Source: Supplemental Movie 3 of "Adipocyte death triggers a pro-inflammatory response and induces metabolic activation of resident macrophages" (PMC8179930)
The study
The authors keep small pieces of mouse epididymal white fat alive in culture and film how adipose tissue macrophages behave around lipid droplets and dead fat cells. Other experiments kill single fat cells with a laser; by the paper's description, this movie is not one of those.

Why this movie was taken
It is one of three live-imaging examples of macrophages handling lipid droplets, probably left by ruptured fat cells. The explant is from a high-fat-diet-fed MacGreen mouse (Csf1r-eGFP macrophage reporter), stained with BODIPY 558/568 C12. Colours are as displayed: green is BODIPY-stained lipid, red is macrophages. Single panel, confocal. The printed clock runs from 0 to 8460 min (about 5.9 days), about 30 min per distinct frame; frames seem to be stored twice. Scale bar probably 25 µm, as in the matching figure; the movie does not label it. The paper does not caption the three examples separately.

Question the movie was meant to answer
How do macrophages interact with lipid droplets over several days, and what happens to the droplets?

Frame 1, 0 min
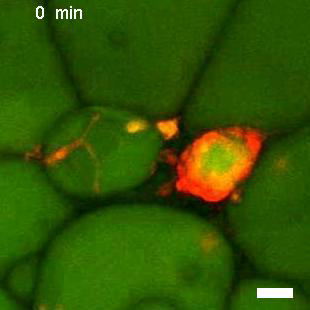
This is obese mouse epididymal fat: large adipocytes, each nearly filled by one triglyceride droplet, with Csf1r-eGFP macrophages in the narrow spaces between them. A healthy adipocyte keeps its lipid behind a thin rim of cytoplasm and releases it as fatty acids by regulated lipolysis. When an adipocyte dies, the remaining lipid is often too large for one macrophage to engulf. In other studies of obese fat, macrophages then gather around it in crown-like structures, digest it piecemeal and become lipid-laden. This movie asks what macrophages do with such droplets over days.

At the start, one droplet is already enclosed. A thick, strongly reporter-positive macrophage rim surrounds a BODIPY-stained core, probably about 20 µm across, in a space between intact-looking adipocytes. The whole body is about 60 µm long, large for a single macrophage, so it could be several cells packed together or a fused giant cell; no internal boundaries settle this. Lipid and reporter signals overlap inside the rim, suggesting lipid uptake, although overlap in depth could contribute. Nearby, a slender macrophage extends branched processes over a smaller adipocyte, apparently in contact with its surface, and compact cells or cell fragments carry both signals. The droplet's origin was not filmed; a ruptured adipocyte is likely.

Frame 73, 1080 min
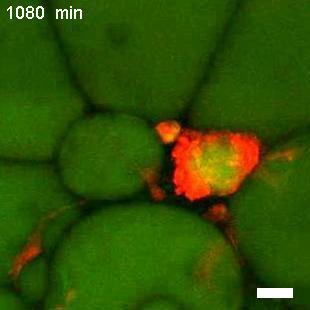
The macrophage body is still holding its lipid after 18 hours, but the work looks slow. The reporter-positive rim stays in the same niche and keeps remodelling, and by now its edge facing the smaller adipocyte is lobed and ruffled. The BODIPY core changes shape from hour to hour, with lipid and reporter signals intermixed around it. This fits macrophages working into the droplet surface and taking up lipid piecemeal, although the core has not clearly shrunk and a shift in focal plane could also blur its border.

The slender macrophage withdraws its branches from the smaller adipocyte within about three hours, stretches along the gap beneath it, and a cell that is probably the same one now lies farther along, beside another small lipid-filled profile. Its contact was perhaps surveillance, and it did not join the rim. A second lipid-positive cell on the adipocyte stretches along its upper edge from about 450 min, touches the compact lipid-positive cell and thins out of view by about 900 min. The compact cell barely moves, while the large body's edge extends toward it.

The smaller adipocyte already narrows, from about 83 × 67 to 75 × 61 µm, although no macrophage cover surrounds it. It may be losing lipid, or its plane may have shifted.

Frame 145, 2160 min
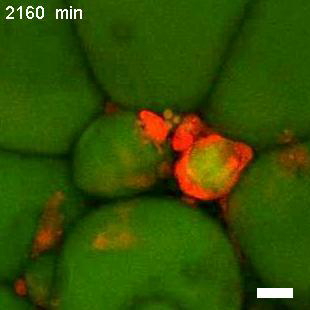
A macrophage leaves the enclosed droplet for the smaller adipocyte, so at least part of the rim is made of separate, mobile cells. A pointed, strongly reporter-positive lobe of the rim faces that fat cell by about 1900 min and sends short processes onto it. Between 2010 and 2040 min the lobe goes from the rim, whose reporter-positive area drops by about a quarter, while a body with a spread front appears on the adipocyte and then rounds up against its edge, roughly 15 µm away.

In the same half hour the compact lipid-positive cell, by now a cluster of small droplets, is reduced to a few beads beside the newcomer. That macrophage may have taken the rest, or the cluster may have broken up or moved out of focus.

Other macrophages keep the large droplet enclosed. Its core is again rounded and about 22 µm across, as at the start, so its blurred outline at 1080 min was mostly cover or focus. The brightly BODIPY-stained area, which includes lipid overlapping the rim, roughly halves after 1700 min; lipid processing or a depth change could explain this. The smaller adipocyte narrows further, to about 65 × 58 µm. A slender macrophage stretches around it and then shortens, apparently patrolling.

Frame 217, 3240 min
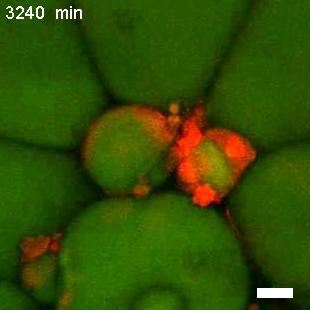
The macrophages holding the large droplet rearrange around it, and the lipid is reshaped. The BODIPY core stays round until about 2340 min, is then partly covered by reporter-positive material, and by 3060–3240 min lies as a narrower, elongated strip. Macrophages are probably pressing into the droplet or spreading across it. Some lipid may have been removed, but one optical plane cannot establish lost volume. The rim now looks lobed, with rounded profiles bulging at its edges, strengthening the case for several packed cells, though lobes of a giant cell remain possible.

The macrophage on the smaller adipocyte first touches the nearby lipid beads, then from about 2715 min extends a broad, smooth-edged sheet over the fat cell; its bright body and the sheet roam over the adipocyte together for about seven hours. The sheet's mixed signal probably reflects thin macrophage cytoplasm above adipocyte lipid, although an engulfed droplet could look similar. At 3180 min a flattened, strongly reporter-positive cell, probably the same one, lies at the adipocyte's lower outer edge, and by 3240 min a diffuse crescent lies along its upper side. It therefore seems to circle the fat cell rather than leave it. The adipocyte keeps its lipid and narrows only slightly. Two beads remain.

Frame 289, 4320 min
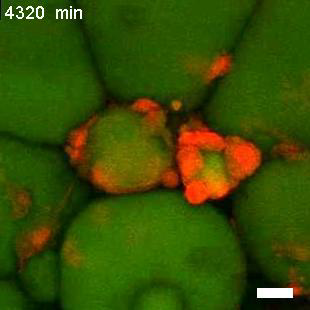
Macrophages now gather around the smaller adipocyte beside the enclosed droplet. The bright macrophage on its upper edge stretches at 3675 min and is seen in turn on the upper outer side, the outer side and, by 3720 min, the underside, so it probably crawls more than halfway around the fat cell in about an hour. It then lies flattened beneath it for about seven hours before moving to the outer corner. From about 3600 min other reporter-positive cells also settle along the edge, and by 4320 min patches occupy much of the perimeter. This resembles an early crown-like arrangement, which elsewhere marks dying adipocytes. The cell still holds its lipid, and its visible profile is only a little smaller, which cover could explain, so its death is only a guess. The droplet's rim sends processes toward it around 3600 min, but more macrophages also appear in other gaps, so wider migration or cells entering the focal plane could contribute.

Around the original droplet, rounded lobes now crowd a smaller visible BODIPY core, with mixed signal at its lower end. Digestion or growing macrophage cover could explain this. Of the two beads, the one nearer the rim dims after 3375 min as macrophages crowd it, and later shows only faintly beside a reporter-positive cell, so it was probably captured or displaced; the other persists.

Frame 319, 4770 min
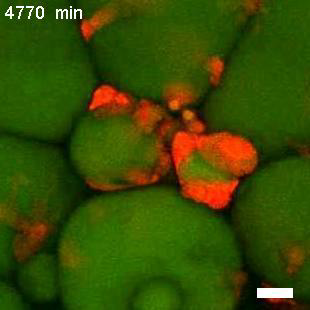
The macrophages keep redistributing around both lipid bodies, and neither is visibly consumed over these 7.5 hours. On the smaller adipocyte, reporter-positive cells leave most of the outer side and end as a bright, lobed cluster at its upper edge, where neighbouring fat cells meet. Others stay beneath it, and irregular reporter-positive material builds up on the side facing the droplet. The crown-like arrangement is therefore partial and shifting, and the adipocyte remains full of lipid, so its death is still unproven. A spindle-shaped macrophage briefly appears in an adjoining gap, probably patrolling.

Around the original droplet, separate lobes give way by about 4545 min to a smoother, more continuous rim. Tighter packing, spreading or fusion could do this. Mixed signal nearly hides the core at 4695 min, but a clear BODIPY wedge is back by 4770 min, so its smaller look at 4320 min probably owed much to macrophage cover. The faint bead beside the rim brightens by 4395 min, against a reporter-positive cell, so it has been held or displaced there rather than digested.

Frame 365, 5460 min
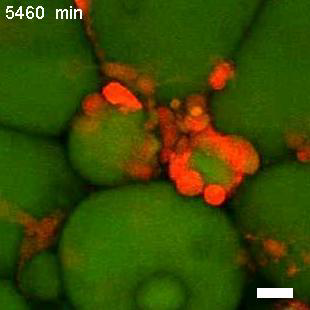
The macrophages holding the original droplet are at least partly separate cells. By 4890 min the rim's smooth lower part resolves into two rounded, sharply bounded, strongly reporter-positive profiles that persist to 5460 min. The smooth rim at 4770 min therefore probably reflected tight packing there rather than fusion. Mixed signal covers much of the BODIPY core around 5115 min, but a clear oval is back by 5235 min, so the lipid again outlasts its cover and net digestion remains unresolved.

On the smaller adipocyte, the bright cluster rounds up, then flattens along the upper edge, while the strip beneath disappears by 5235 min. Mixed-signal patches remain on the side facing the droplet, where lipid-containing macrophages or debris crowd the gap. The adipocyte stays large. One bead now lies against, or inside, a reporter-positive cell adjoining the rim, suggesting capture; another persists outside.

A slender macrophage stretches down an adjoining gap at 5235 min; an elongated profile, probably the same cell, then appears near the cluster, suggesting migration toward it.

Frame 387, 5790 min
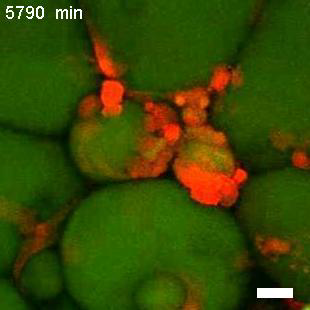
The macrophages around the original droplet change which side they occupy, and the lipid remains. The two rounded rim cells do not hold their shape: one flattens into a wedge by 5565 min, while the other turns ragged at 5625 min and is joined by further lobes. By 5790 min strong reporter signal is packed into a lobed mass on the side facing the largest adipocyte, and the opposite side has only mixed signal. Cells have probably crawled around the droplet, though movement through the focal plane could contribute. The BODIPY core narrows to a strip at 5685 min but reopens by 5730 min, so this was again changing cover, not consumption.

Beside the smaller adipocyte, granular, mixed-signal material expands in the gap facing the droplet, probably lipid-laden macrophages or debris. A slender macrophage comes down an adjoining gap to reach the bright cluster, supporting recruitment there. A thin reporter-positive process stretches toward the beads by 5790 min, when the outer bead gains reporter signal, suggesting contact or early engulfment. Both beads persist.

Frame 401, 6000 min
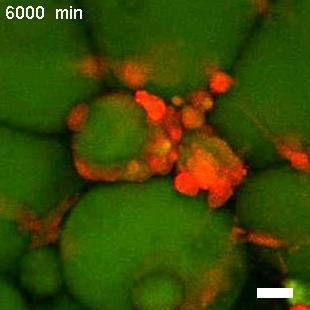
The macrophages concentrate on the smaller adipocyte's droplet-facing side. The bright cluster on its upper edge flattens and stretches, then crawls roughly 25 µm around the fat cell by 5895 min and stops against the granular material in the gap. Within that material, rounded lipid-rich inclusions become distinct amid reporter signal, favouring lipid-laden macrophages over debris alone. A reporter-positive strip also reappears beneath the adipocyte by 6000 min, making the crown-like cover more complete. The lipid core looks narrower, but spreading cover could explain this, and death remains unproven.

On the original droplet, the macrophage mass separates into lobes, some pushing across the core until only a BODIPY arc shows. Similar cover has reversed before, so this is not evidence of consumption.

The process reaching the beads is gone by 5895 min and the small outer bead remains, so that contact was probably exploratory rather than early engulfment. Another macrophage briefly stretches over the adjoining adipocyte, then thins and withdraws. Beyond the largest adipocyte, a small round body comes into view that stains more strongly with BODIPY than any fat cell here, with a macrophage nearby; it is probably a free lipid droplet.

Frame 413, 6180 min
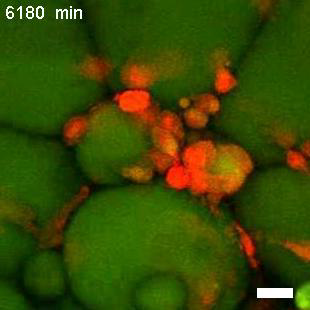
The macrophages again redistribute around both lipid bodies without visibly consuming either. On the original droplet, strong reporter signal shifts to the side facing the smaller adipocyte, while the far side thins to mixed signal and a rounded BODIPY core reopens by 6150–6180 min. The arc at 6000 min was therefore mostly cover. One rim cell rounds up and is nearly detached by 6090–6150 min, then lies between the main mass and the granular material, again supporting separate cells, at least at the rim.

On the smaller adipocyte, the strip beneath is largely gone by 6030 min, as signal gathers on the outer side and then shrinks to one oval profile. The bright cluster rounds up and crawls back roughly 15 µm to the upper edge, extending a pointed process at 6150 min. The fuller crown was thus brief, and the lipid profile does not clearly change over these three hours. The lipid-rich inclusions and outer bead persist.

In an adjoining gap, a macrophage turns and stretches along the largest adipocyte, probably patrolling.

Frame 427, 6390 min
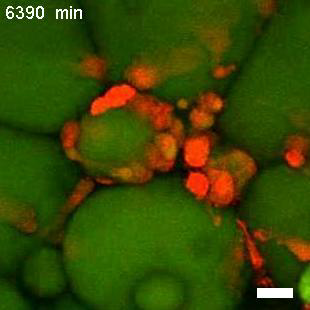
The macrophages on the original droplet come apart into individual cells and loosen their hold. The upper rim lobe rounds up by 6285 min and is separated by a dark gap by 6315 min. The nearly detached cell from 6180 min moves back beneath it, beside a third rounded profile. This is the clearest evidence so far that much of the rim is separate macrophages rather than one giant cell, though a fused remnant is still possible. The exposed BODIPY core is dimmer from 6315 min, under a thin mixed-signal rim. Lipid loss is possible, but so is a focal shift as the cells pull away.

On the smaller adipocyte, the bright cluster rounds up, then elongates and crawls about 15 µm along the upper edge toward the outer side. Mixed signal spreads beneath, so the crown-like cover is again nearly complete, probably through renewed spreading; the lipid core persists.

The macrophage along the largest adipocyte extends a thin process toward the droplet around 6285–6315 min, but does not join it. The outer bead remains.

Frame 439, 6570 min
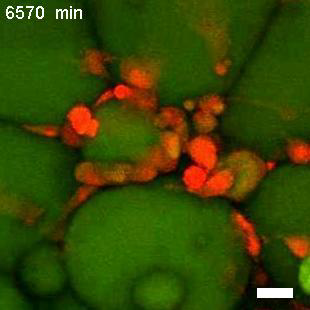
The macrophage cover on the smaller adipocyte divides and spreads around it. The bright cluster stretches at 6420 min and separates by 6450 min into two unequal bodies. The larger rounds up and crawls to the outer side, roughly 17 µm in the next two hours, while the smaller stays on the upper edge and later extends a tapered process along it. The cluster was probably two macrophages; cell division or shedding of a fragment is less likely but not excluded. A slender macrophage enters the adjoining gap from 6450 min and advances to the outer side, suggesting recruitment. The mixed-signal layer beneath becomes a distinct lobed band joined to the droplet-facing side. The crown-like cover is thus nearly complete, but the lipid core persists and death remains unproven.

On the original droplet, the loosened cells press together again by 6480 min, so the earlier separation was temporary. The lipid-containing profile stays large, with mixed signal across it, probably thin macrophage cover or lipid uptake. The outer bead persists.

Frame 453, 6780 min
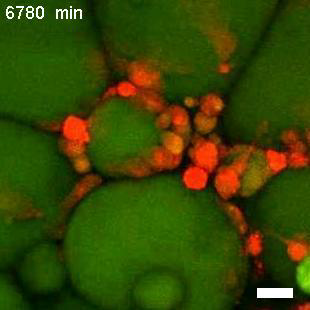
The macrophages on the original droplet loosen again while another arrives on its far side. One rim cell rounds up and separates by 6645 min, and its neighbour rounds against the lipid by 6675 min, again supporting individual cells over one fused body. The exposed BODIPY core then looks round and brighter, so the dimming noted from 6315 min was probably cover or focus, not loss. From 6750 min the neighbour appears to send a band of cytoplasm across the core, which by 6780 min splits the visible lipid. Opposite, a thin process in the gap links up with reporter-positive material farther along, and by 6780 min a compact macrophage sits against the droplet, probably having crawled in behind that process.

On the smaller adipocyte, the band beneath thins and retracts from its outer end, leaving a small mixed-signal profile under the outer macrophage. The lipid core looks rounder and fully retained, so the near-complete crown was again temporary. The lipid-rich inclusions and outer bead persist.

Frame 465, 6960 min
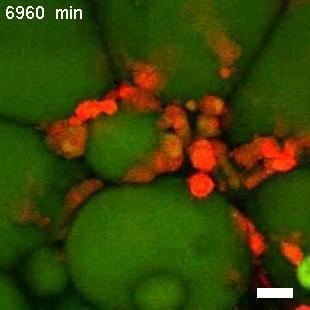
The macrophages at the original droplet now break up its enclosed lipid mass, or move it out of view. The band crossing the core widens at 6810 min, and the lipid on either side shrinks to a mixed-signal sliver by 6840 min. From 6870 min mixed-signal lobes and dark gaps occupy its place, and by 6960 min only a thin BODIPY strip remains near the rim cells. Unlike earlier cover, these gaps show that the core has left this plane. About an hour seems too fast for digestion alone, so macrophages probably split the droplet and took up or displaced pieces, though a shift in depth remains possible. The newly arrived far-side macrophage enlarges, becomes angular and then lobed, and presses against an elongated lipid-containing body.

On the smaller adipocyte, the outer macrophage stretches from 6840 min and crawls toward the upper-edge cell, exposing a swollen mixed-signal mass, probably a lipid-laden macrophage. The cover beneath contracts toward the droplet-facing side, while this fat cell keeps its lipid.

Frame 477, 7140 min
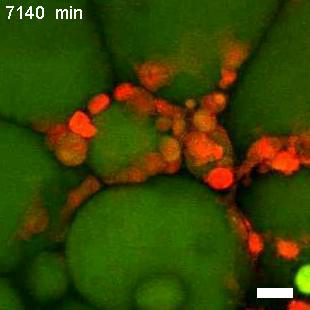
The macrophages at the original droplet regroup around lipid that is still there. From 7050 min a BODIPY crescent reappears beside the upper rim cell, inside a thin mixed-signal rim, and it persists to 7140 min. The loss at 6960 min therefore probably reflected lipid displaced or tilted out of the plane more than fragmentation and uptake, although the visible lipid is still far smaller than the earlier core. The upper rim cell now shows mixed signal, from lipid uptake or overlap with the droplet. The rounded macrophage beneath crawls roughly 10–15 µm to the far side. The far-side macrophage separates into two lobes as its elongated lipid-containing neighbour fades, then sends a process back to the rounded cell by 7110–7140 min.

On the smaller adipocyte, the outer macrophage reverses, compacting and then crawling back to the outer side. An oval body separates from the upper-edge group behind it, and cover beneath spreads outward again. This fat cell and the outer bead retain their lipid.

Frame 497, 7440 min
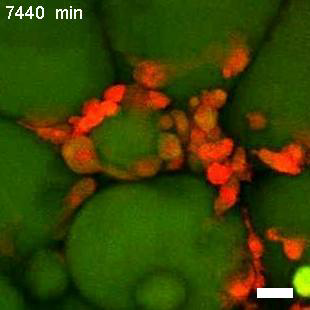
The macrophages at the original droplet are joined by a neighbour. The far-side group splits: by 7290 min its nearer lobe has stretched along the process reaching toward the rounded rim cell, and by 7335 min it lies against that cell, having crawled roughly 20 µm. That process was therefore probably the leading edge of a migrating cell. The rounded cell meanwhile ruffles, sends a short process onto the largest adipocyte and rounds up again, while a tapered reporter-positive body spreads over that fat cell below it. As they crowd in, the BODIPY crescent is reduced to mixed-signal remnants by 7440 min; uptake, displacement and cover remain possible.

More reporter-positive material gathers farther along the largest adipocyte from 7290 min, suggesting recruitment or entry into focus.

On the smaller adipocyte, the outer and upper-edge macrophages close into a continuous lobed group. The swollen lipid-laden profile keeps its place as cover beneath thins to a strand. The fat cell's lipid, the inclusions and the outer bead persist.

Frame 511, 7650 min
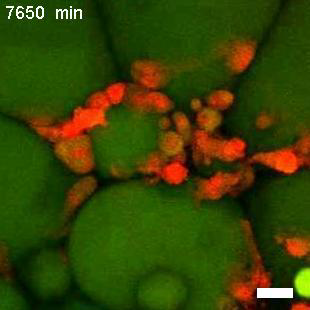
A macrophage leaves the original droplet and crosses to the smaller adipocyte, so individual cells can shift between neighbouring lipid bodies. The rounded rim cell barely moves until 7575 min, then crawls roughly 25 µm along the largest adipocyte's edge by 7650 min, stopping beside the lipid-rich inclusions. It stays compact as it goes, confirming that it was not part of a fused body.

The tapered macrophage it leaves behind pulls back, bunches up by 7575 min, then stretches along the same fat cell. A dim BODIPY space opens between it and the upper rim cell. This could be residual or out-of-focus lipid; the bright core has not returned, but consumption remains unproven. From the far side, another macrophage extends a process and meets, or nearly meets, the upper rim cell from 7620 min.

On the smaller adipocyte, the upper-edge group shows separate rounded cells at 7620 min, then flattens. The strand beneath disappears, while the fat cell's lipid, the swollen lipid-laden profile and the outer bead persist.

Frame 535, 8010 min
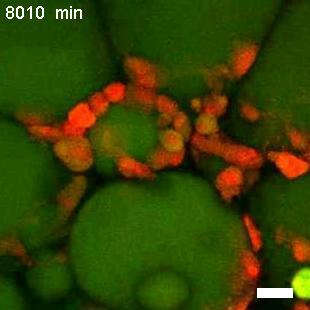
The macrophage that crossed from the original droplet now appears to join the cover around the smaller adipocyte. It merges with the signal beside the lipid-rich inclusions by 7710 min, and a strongly reporter-positive body, probably the same cell, then flattens beneath the fat cell, about 25 µm from where the crossing ended. With the upper-edge group resolved into a chain of rounded cells, the crown-like cover is again nearly complete. A mixed-signal veil over the lipid core comes and goes, fitting thin macrophage cytoplasm rather than lipid loss.

At the original droplet, the tapered macrophage probes along the largest adipocyte until about 7770 min, then withdraws and rounds up, while the upper rim cell stretches into a rod. The far-side macrophage withdraws from it by 7950–8010 min, so that contact was temporary. The dim BODIPY space persists between them.

Along the largest adipocyte, a slender macrophage enters the gap from 7950 min, probably migrating or patrolling. The inclusions and outer bead remain.

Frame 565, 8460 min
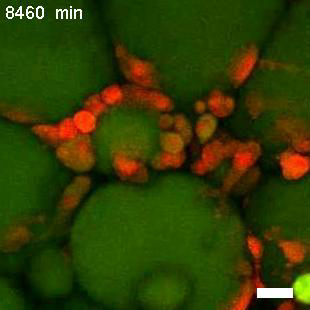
The macrophages end the movie still reorganising around lipid that they have not clearly cleared. At the original droplet, the rod-shaped and rounded cells lose their separate outlines by 8160 min, and reporter-positive lobes then arch around the dim BODIPY space, partly re-enclosing it. A mixed-signal oval, probably a lipid-laden macrophage or a lipid remnant, persists below. From 8235 min a stretched far-side macrophage reaches this group; by 8460 min the gap reopens and a bright cell lies within the arch, so it probably crossed. A branched process now spreads onto the largest adipocyte.

The slender macrophage beside that fat cell turns back, rounds up near a neighbour, and a similar cell later re-enters the gap, favouring patrol over recruitment.

The smaller adipocyte keeps its lipid within a crown-like cover lasting these 7.5 hours, although its macrophages still round up and shift. The inclusions, swollen lipid-laden profile and outer bead persist. Over nearly six days, macrophages rearranged and shared lipid sites; complete digestion was not shown.

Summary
In this obese fat, macrophages gather around lipid too large to engulf, probably spreading over its surface and taking it up slowly. From 0 min a lipid droplet sits inside a macrophage rim. For about 4.5 days cells rearrange around it, and its BODIPY core is repeatedly covered and re-exposed. At 2010–2040 min one cell leaves the rim for the smaller adipocyte, and from 6285 min more rim cells separate, showing that much of the rim is individual macrophages. After 6840–6960 min the core is largely lost from this plane; a crescent returns at 7050–7140 min, then only dim lipid remains.

From about 3600 min macrophages settle around the smaller adipocyte, and a shifting crown becomes nearly complete by 7650–8460 min. Some arrive by crawling, including another cell from the droplet at 7575–7650 min. Lipid-rich inclusions, probably lipid-laden macrophages, accumulate between the two sites. The smaller adipocyte's visible profile falls from roughly 4250 to 1600 µm², and about 60% of that loss comes before 3600 min, ahead of the crown. It still holds lipid at the end.

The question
The movie answers this partly. It clearly shows that macrophages surround lipid collectively, reshape their cover, leave, return and move between sites (0, 2010–2040, 4770, 6180, 7140 and 7575–7650 min). The droplets' fate is less clear. The enclosed core lasts for days, then mostly disappears from this plane (6840–7440 min) while mixed-signal bodies become common nearby (6180–8460 min). That fits break-up and transfer into macrophages, but displacement, covering cells and drift in depth could contribute, and transfer of the lipid was not followed. Complete digestion is not shown; in another example from the same study, a smaller free droplet does shrink to a speck within one macrophage in about a day and a half. The enclosed droplet's origin was not filmed, so rupture of a fat cell remains an inference.

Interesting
1. The smaller adipocyte narrows steadily from the first day, before lasting macrophage cover, while its largest neighbour keeps its width to within about 5%. It may be losing lipid by lipolysis or already failing, with macrophages responding later. Confidence is moderate for the order, low for cause, because the plane may have shifted. Volumetric imaging with perilipin and a death dye, with and without macrophage depletion, would test this.

2. Twice a macrophage leaves one lipid body and settles on another (2010–2040 and 7575–7650 min). The first lands beside the fat cell that later gains a crown. Such cells could carry lipid or signals between sites and help crowns spread. I am fairly sure of both crossings, but not of any cargo. Sparse photoconversion of rim cells, with labelled droplet lipid, would show it.

3. A bead about 7 µm across, small enough to engulf, apparently persists from about 2160 min to the end despite nearby macrophages and brief contacts. It may lack an uptake signal or already lie within a cell; its mixed signal allows the latter. Confidence is moderate for persistence, low for cause. Membrane, lysosome and phosphatidylserine labelling would distinguish these.

